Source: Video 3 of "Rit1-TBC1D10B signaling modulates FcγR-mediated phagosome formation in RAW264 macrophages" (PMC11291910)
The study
The authors film live RAW264 mouse macrophages taking up sheep red blood cells coated with rabbit IgG (IgG-Es), which engage Fcγ receptors. They test what the small GTPase Rit1 and TBC1D10B, a GTPase-activating protein for Rab GTPases, do in this uptake.

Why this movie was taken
To follow both proteins in the same living cell. Cells co-express wild-type TBC1D10B tagged with GFP and wild-type Rit1 tagged with TagRFP (tags as given in the caption), and were incubated with IgG-Es. Three panels, all greyscale, left to right: phase contrast ("Phase"), TBC1D10B ("TBC1D10B-wt") and Rit1 ("Rit1-wt"). Brightness in the middle and right panels reports the tagged protein. Laser confocal fluorescence, 63× objective, images every 15 s; playback is stated as 90 × real time. No clock is printed, and many file frames are repeats. The scale bar is unlabelled; it is 10 µm in the related figure, so probably 10 µm here.

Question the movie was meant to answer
Where is each protein in the cell before, during and after contact with IgG-Es, and how do the two distributions compare over time?

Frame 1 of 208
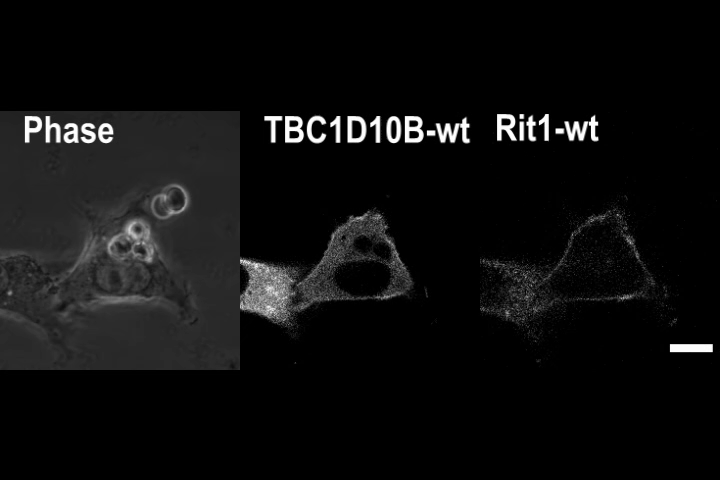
A RAW264 macrophage is about to have its Fcγ receptors engaged by IgG-coated erythrocytes. In other work, receptor clustering triggers Src-family and Syk signalling, and actin pushes the membrane around the particle into a cup that seals as a phagosome. Rab GTPases help guide this remodelling; TBC1D10B, a GAP, would switch its target Rabs (Rab35 among those reported) off. Rit1, a Ras-family GTPase without a lipid anchor, is known to bind membrane through its basic C-terminal tail. The experiment asks whether the two proteins meet at the cup.

At the start they are distributed differently. TBC1D10B fills the cytoplasm, is excluded from the nucleus and is modestly enriched along the cell margin, including the ruffled apex. Rit1 mostly outlines the plasma membrane, with little signal inside, so they already overlap at the cell edge.

Uptake has probably begun before filming: two of three erythrocytes near the nucleus coincide with round voids in cytosolic TBC1D10B, so they are either internalised or in deep pockets. Neither protein clearly rims these voids. The third leaves no obvious void and may lie above the optical section. Two more erythrocytes sit just beyond the apex, beside a thin extension seen in phase, and are candidates for the next uptake.

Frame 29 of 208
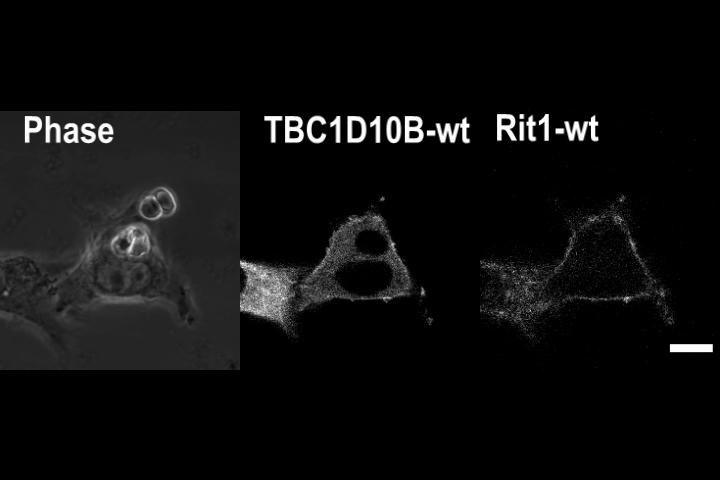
The macrophage is packing its engulfed erythrocytes together. The two voids in cytosolic TBC1D10B join early in the interval and round up into one larger void, while in phase the three erythrocytes draw into a tight cluster at the same place. Fusion of neighbouring phagosomes, or of deep pockets, would explain this. Alternatively, the thin cytoplasm between them may have been squeezed out or left the optical section. Neither protein clearly rims the merged void, so this compartment shows no detectable enrichment of either.

Beyond the apex, the erythrocyte pair shifts about 2 µm toward the cell and turns until both lie side by side. A small spot containing both TBC1D10B and Rit1, faint from the first image, brightens steadily at the edge of the nearer erythrocyte, probably the tip of the thin extension touching it. Receptor-driven tethering and actin-based pulling could move the pair, though passive tumbling also fits. No cup is visible yet. Both proteins also mark the thin process at the opposite corner, so their overlap is not specific to erythrocyte contact.

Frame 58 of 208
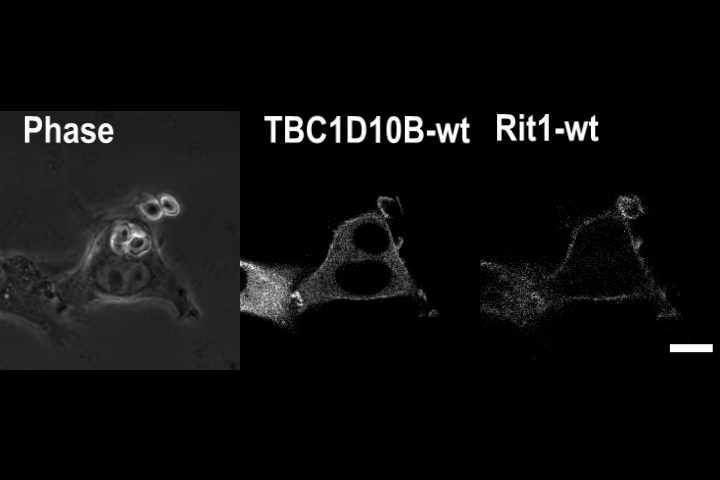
The macrophage is now building a phagocytic cup around the nearer erythrocyte of the pair. Over about 90 s, the contact spot lengthens into a hook, then a V, and finally a curved band that follows the erythrocyte in phase. This steady advance along the particle supports receptor-guided, probably actin-driven extension over passive tumbling. TBC1D10B and Rit1 appear on the cup together, with no resolvable lag. By the end Rit1 forms an almost complete ring, while the TBC1D10B outline still has gaps, so sealing cannot be claimed.

TBC1D10B in these thin sheets is at least as bright as in the cytoplasm, suggesting membrane recruitment, and Rit1 is brighter there than along most of the cell edge, though stacked membrane could contribute.

Both proteins also mark a small flap growing from the cell's flank without an erythrocyte. A bright TBC1D10B fold develops at the neighbour's border, with weaker Rit1, so both probably join membrane protrusions generally. The older merged void remains unrimmed.

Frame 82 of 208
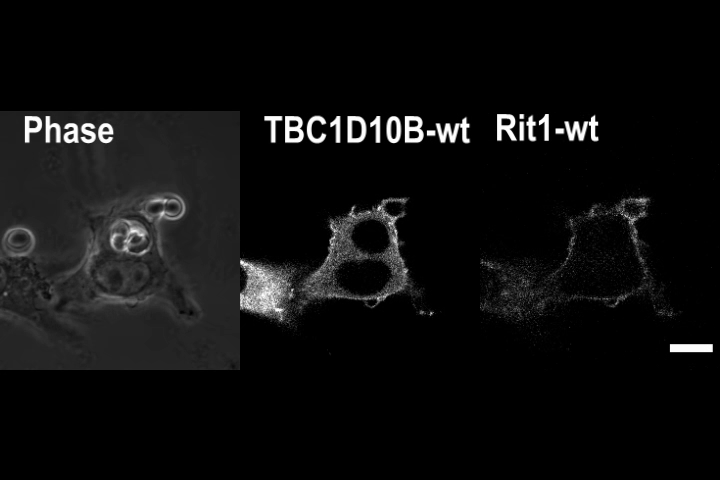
The macrophage is closing its cup around the nearer erythrocyte and starting to reach the farther one. Over roughly 75 s, TBC1D10B fills most of the gaps in its outline, from about half to nine-tenths of the way round, catching up with the Rit1 ring. The ring then narrows and flattens while the erythrocyte loses its bright phase halo and looks elongated, so the cup is probably squeezing it. The farther erythrocyte stays round and haloed, but a strand carrying both proteins now extends from the ring along its edge. Sealing still cannot be judged from one optical section.

Ruffling spreads at the same time: both proteins brighten along the flank below the cup, then on folds across the apex, and a spike on the basal edge becomes a loop. Fcγ receptor signalling may drive this, but these folds hold no erythrocyte, strengthening the view that both proteins follow protruding membrane generally. The neighbour's bright TBC1D10B fold shrinks away, so such enrichment is reversible. The older merged void stays unrimmed. A new erythrocyte arrives beside the neighbour without a visible response.

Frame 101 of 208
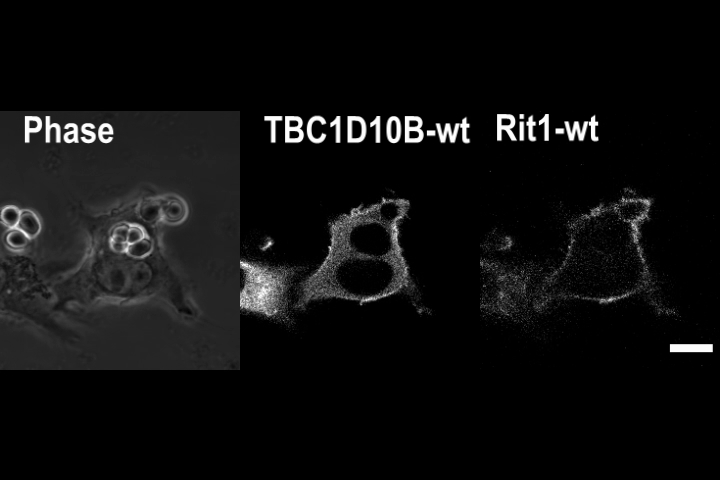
The macrophage is drawing the nearer erythrocyte into its cell body. Over roughly 60 s, the narrow void inside the cup becomes rounder and cytosolic TBC1D10B comes up against its inner side, while the erythrocyte loses most of its phase halo. By the end TBC1D10B on that inner side is no brighter than the cytosol, whereas Rit1 still outlines it at about twice its surroundings; a weak TBC1D10B rim could be hidden by the cytosolic pool. Sealing remains unproven. Rit1 and TBC1D10B also extend toward the farther erythrocyte, without enclosing it.

A second engagement probably starts at the neighbour, where two more erythrocytes arrive. A short TBC1D10B bar and faint Rit1 signal appear at the edge of the erythrocyte already there, then lengthen; Rit1 becomes curved. A trace of Rit1 shows there one image earlier, too faint to call a lag. The bar looks detached, probably because the extension connects outside the optical section.

Ruffles remodel without erythrocytes: an apical fold curls into a small loop, perhaps a macropinocytic attempt, then loses that shape, while the basal loop collapses into a bright strip carrying both proteins. The older void stays unrimmed, although phase now suggests four erythrocytes there rather than three.

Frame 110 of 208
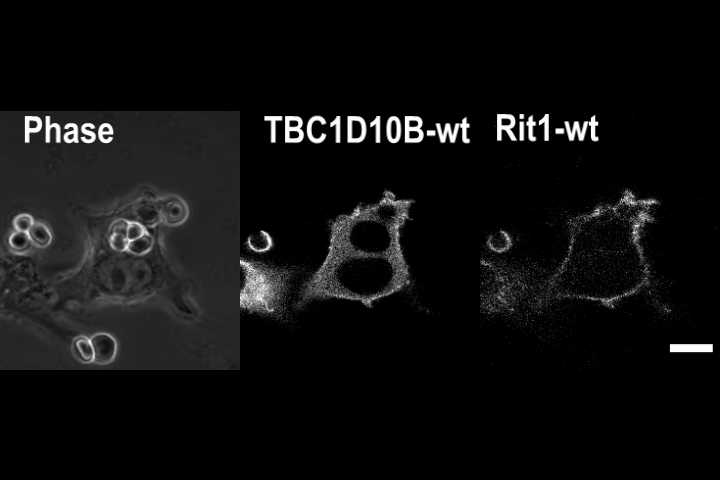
The neighbour is now wrapping the erythrocyte it touched. Within about 30 s the short bar lengthens through a hook into a C covering most of that erythrocyte, with its gap on the side away from the cell body. This confirms the bar as an early cup. TBC1D10B and Rit1 advance together, without a resolvable lag at 15 s sampling. The engaged erythrocyte barely moves while its two companions swing around it, supporting receptor tethering. The cup still appears separate from the neighbour's body, so its connection probably lies outside this optical section.

At the first macrophage, the nearer erythrocyte is shedding its Rit1 outline. Its void stays dark and surrounded by cytosolic TBC1D10B, yet Rit1 on the side facing the cell body falls by about 40%, while Rit1 on the cell surface beside it stays bright. That fits early loss from a newly internalised compartment better than a shift in depth, although compression may contribute and closure itself is not shown. The farther erythrocyte remains round and haloed despite the extension along its edge.

Both proteins also enter an enlarging apical fold and a new basal nub, neither holding an erythrocyte. The older void stays unrimmed.

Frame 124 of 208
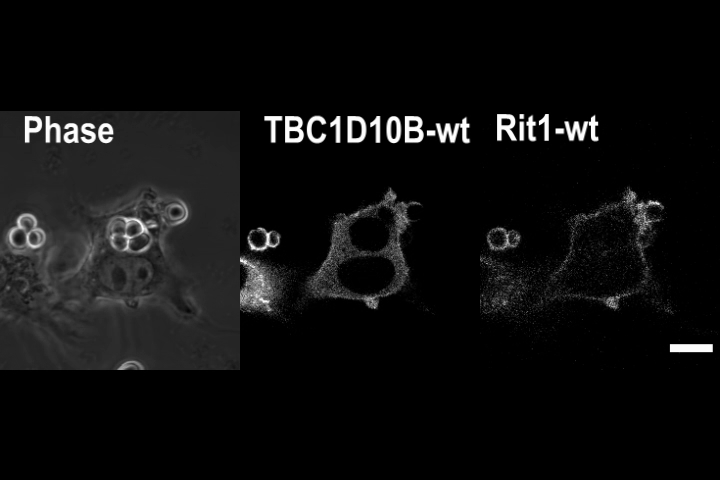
The neighbour now closes its cup around the first erythrocyte in this optical section and starts a second cup on the erythrocyte beside it. Over about 45 s, a small TBC1D10B and Rit1 flare sprouts from the first cup where the two erythrocytes touch, then curves into a second, smaller loop. Membrane probably spreads directly from one IgG-coated surface to the next. Meanwhile the gap in the first TBC1D10B outline closes. Both proteins remain on the ring afterward, although sealing above or below this plane is unproven.

At the first macrophage, the nearer erythrocyte joins the older compartment. The Rit1 outline on its inner side fades out, the cytosol separating its void from the older one thins step by step, and by the end the two voids are continuous and still unrimmed. Phagosomes may have fused, or the partition may have thinned below resolution or left the section.

The extension to the farther erythrocyte becomes a cup. Two arms carrying both proteins straddle it, then curve over it as an arc, clearer in Rit1; the arms lengthen over successive images, so a focus shift cannot explain them all. That erythrocyte stays haloed and outside the cell body. The erythrocyte-free basal nub enlarges with both proteins.

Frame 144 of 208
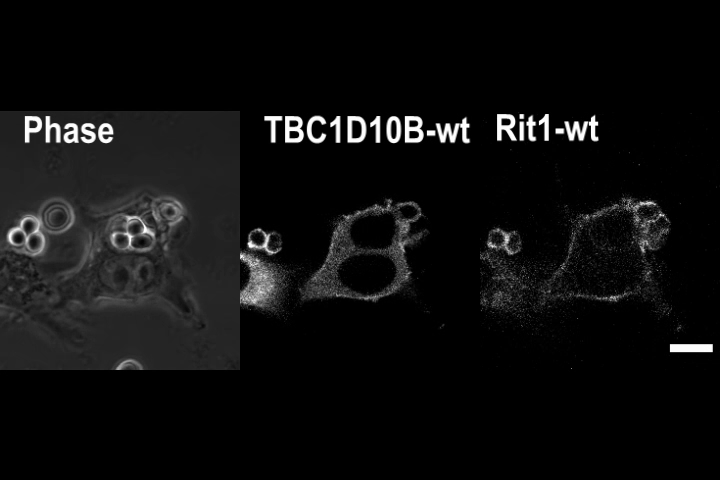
The first macrophage now encircles the farther erythrocyte. The arc closes into an outline carrying both TBC1D10B and Rit1: Rit1 goes almost all the way round first, while the outer gap in TBC1D10B fills gradually over the roughly 60 s interval. The erythrocyte keeps its bright halo until the end, then abruptly loses contrast and looks concentric, probably because the cup covers, squeezes or tilts it. Sealing remains unproven.

At the neighbour, the second cup widens over the same minute into a loop nearly as large as the first. Both proteins stay on both rings, so neither leaves promptly once the outline looks closed. A fresh erythrocyte tumbles in beside this group but draws no visible recruitment.

Just below the farther erythrocyte, a flank fold opens into a loop without an obvious erythrocyte, fuller in Rit1 than in TBC1D10B; it may be a macropinocytic ruffle. Meanwhile the basal nub flattens into the cell edge and the apical fold recedes, so enrichment again follows membrane folding. The older void, now continuous with that of the nearer erythrocyte, remains unrimmed.

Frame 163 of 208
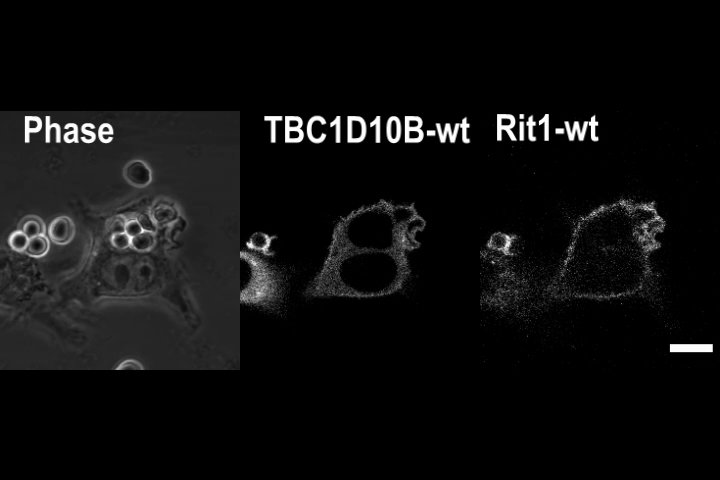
The neighbour's second cup loses its far side in this optical section. Within about 30 s its far side dims and the loop opens into two short arms carrying both TBC1D10B and Rit1, while the first ring stays bright and closed in outline. The cup may have pulled back, but its erythrocyte also takes on a concentric rim in phase, so a tilt or change in depth is equally plausible. Either way, that closed loop was not evidence of sealing. Both proteins still follow the same membrane, with no clear difference in timing.

At the first macrophage, the farther erythrocyte starts to enter the cell body. On its inner side cytosolic TBC1D10B comes up against the void without a bright rim and Rit1 weakens, while both proteins stay strong on its outer side, where the cup wall and cell surface lie together. The outline becomes angular and narrower, probably because the cup is squeezing it. The nearer erythrocyte is now packed flat against the older cluster.

The flank loop curls into a claw-like fold enriched in both proteins but holding no obvious erythrocyte, consistent with active ruffling, and small spikes rise nearby. The older void stays unrimmed, and two loose erythrocytes draw no visible recruitment.

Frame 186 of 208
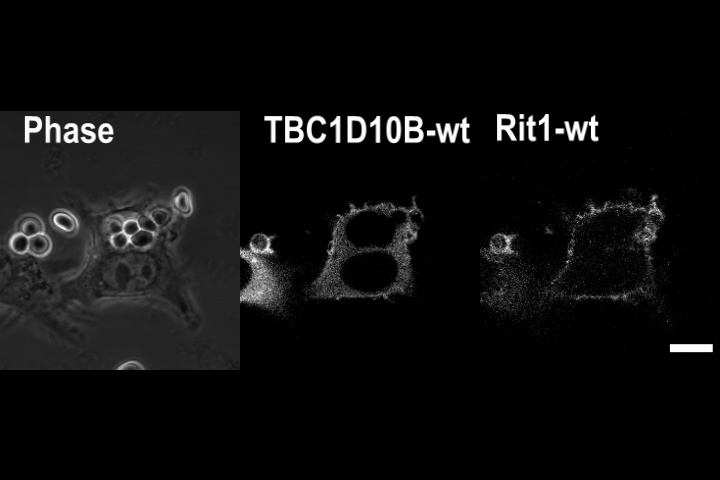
The first macrophage takes the farther erythrocyte into its inner compartment while a new one catches on its apical corner. Early in the interval the cytosolic partition between the farther erythrocyte's void and the older void disappears, and in phase the erythrocyte moves up against the packed cluster and darkens. Fusion of compartments, or thinning of the partition, would explain this. The joint void remains unrimmed on its inner side, although sealing is still unproven.

The new erythrocyte lands early and stays for about a minute, pivoting on edge, so it is probably tethered by Fcγ receptors. A spike carrying TBC1D10B and Rit1 then rises beside it. This may be the start of another cup, but similar spikes sprout along the apex without cargo. The claw-like flank fold tightens into a compact loop containing both proteins, probably as the ruffle folds back.

At the neighbour, both proteins persist on the first ring, now for a little over three minutes after its outline closed, while the second cup stays reduced to short arms. The loose erythrocyte nearby tumbles and separates from that group; in the last image a spot, clear in Rit1 and faint in TBC1D10B, appears at its lower edge, perhaps an early contact.

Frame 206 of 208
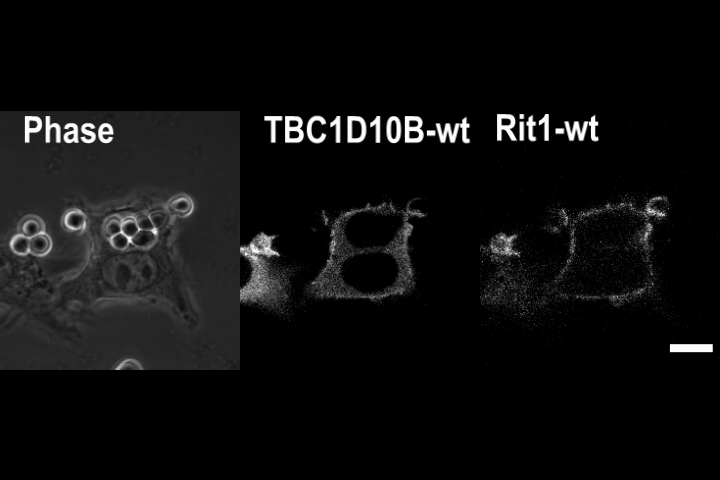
The first macrophage is building two more cups. At its apical corner, the spike beside the tethered erythrocyte splits over about a minute into arms that curve around it. Rit1 ends as a nearly complete ring, TBC1D10B as a hook with gaps, while the erythrocyte becomes teardrop-shaped toward the cell, probably under traction. On the opposite shoulder, the loose erythrocyte moves almost 3 µm toward the cell and then stays put; the small spot at its lower edge persists, and both proteins brighten sharply as a band along its cell-facing edge in the last two images.

At the neighbour, both proteins fill the first ring's dark centre although its erythrocyte stays in place, so the section probably now grazes the cup wall. The short arms beside it lengthen.

The flank loop collapses into an edge strip, as earlier ruffles did. The older void, more than twice as wide in area as soon after its formation, now underlies a packed cluster that includes the nearer and farther erythrocytes and remains unrimmed on its inner side: both proteins mark cups and ruffles together but are missing from the membrane around cargo that has moved inside.

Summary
The macrophage takes up IgG-coated erythrocytes one after another, extending membrane that carries both TBC1D10B and Rit1 around each, and both proteins disappear from the cargo's inner side as it moves into the cell. Times come from the 44 distinct images, 15 s apart (about 11 min in total). At the start, TBC1D10B fills the cytoplasm and lines the cell edge, while Rit1 mainly outlines the plasma membrane. Within the first minute, two voids around earlier erythrocytes merge. Between about 1.5 and 4 min, the cell cups the nearer of two erythrocytes. From about 5 to 6 min TBC1D10B and then Rit1 fade from its inner side, and by 6.5 min its void has opened into the older one. The neighbour forms a cup at about 5–6.5 min and a second on an adjacent erythrocyte at about 6–6.5 min, which opens again by 8 min. The first cell encircles the farther erythrocyte by about 7.5 min, and its void joins the older one at about 8.75 min. By the end two more erythrocytes recruit both proteins. Cargo-free ruffles carry both proteins and remodel throughout. Fcγ receptor signalling and actin probably drive the cups; neither was imaged here, but in a companion movie from this study Rit1 and the actin probe LifeAct surround the same erythrocytes.

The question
Largely answered. Before contact, TBC1D10B is cytosolic with modest edge enrichment, while Rit1 is mainly peripheral (frame 1). During engagement, both follow the same cups with no firm lag at 15 s (frames 58–82, 101–124, 206), although Rit1 tends to be detected first and to outline them more completely. Both also mark ruffles, so enrichment is not cup-specific.

After uptake, both leave. Around the nearer erythrocyte, TBC1D10B on the inner side sinks to the cytosolic level by frame 101 and the Rit1 outline fades over frames 101–120, while the void stays in the section. The farther erythrocyte weakens on its inner side in frames 144–158. A companion GFP-Rit1 movie shows the same loss around an engulfed erythrocyte. The older void is never visibly rimmed. In contrast, the neighbour's first ring keeps both proteins for minutes, so a closed outline does not by itself trigger loss. Rab35, a reported TBC1D10B target, also leaves nascent zymosan phagosomes in these cells (PMC4502309). The moment of sealing was not resolved, the order of loss is uncertain because cytosolic TBC1D10B can hide a weak rim, and overlap does not show binding. Without a membrane-only marker, stacked membrane may explain part of the brightness.

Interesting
1. The compartment holding engulfed erythrocytes enlarges stepwise, from about 37 to over 90 µm² in section, taking in the nearer and farther erythrocytes' voids (frames 10–20, 115–124, 163–167). Phagosomes may fuse, or erythrocytes may share a deep pocket. Confidence is high that the voids become continuous in this plane, low for fusion. Test with z-stacks, a membrane marker and a fluid dye added outside the cell, which would enter only open pockets.

2. The neighbour's second cup sprouts where two erythrocytes touch (frames 110–124). Membrane may pass directly between IgG surfaces, saving a new search. Confidence is moderate, since connections outside the section are unseen. Test with three-dimensional actin imaging of touching pairs, mixing IgG-coated and uncoated erythrocytes.

3. Ruffles curl into cargo-free loops that carry both proteins, then collapse (the basal loop, frames 77–101; the flank loop, frames 124–206). They may be failed macropinocytic cups, with both proteins serving protrusion generally. Confidence is high for co-enrichment, low for macropinocytosis. Test with fluorescent dextran uptake, a membrane-only reference marker and Rit1 or TBC1D10B depletion.

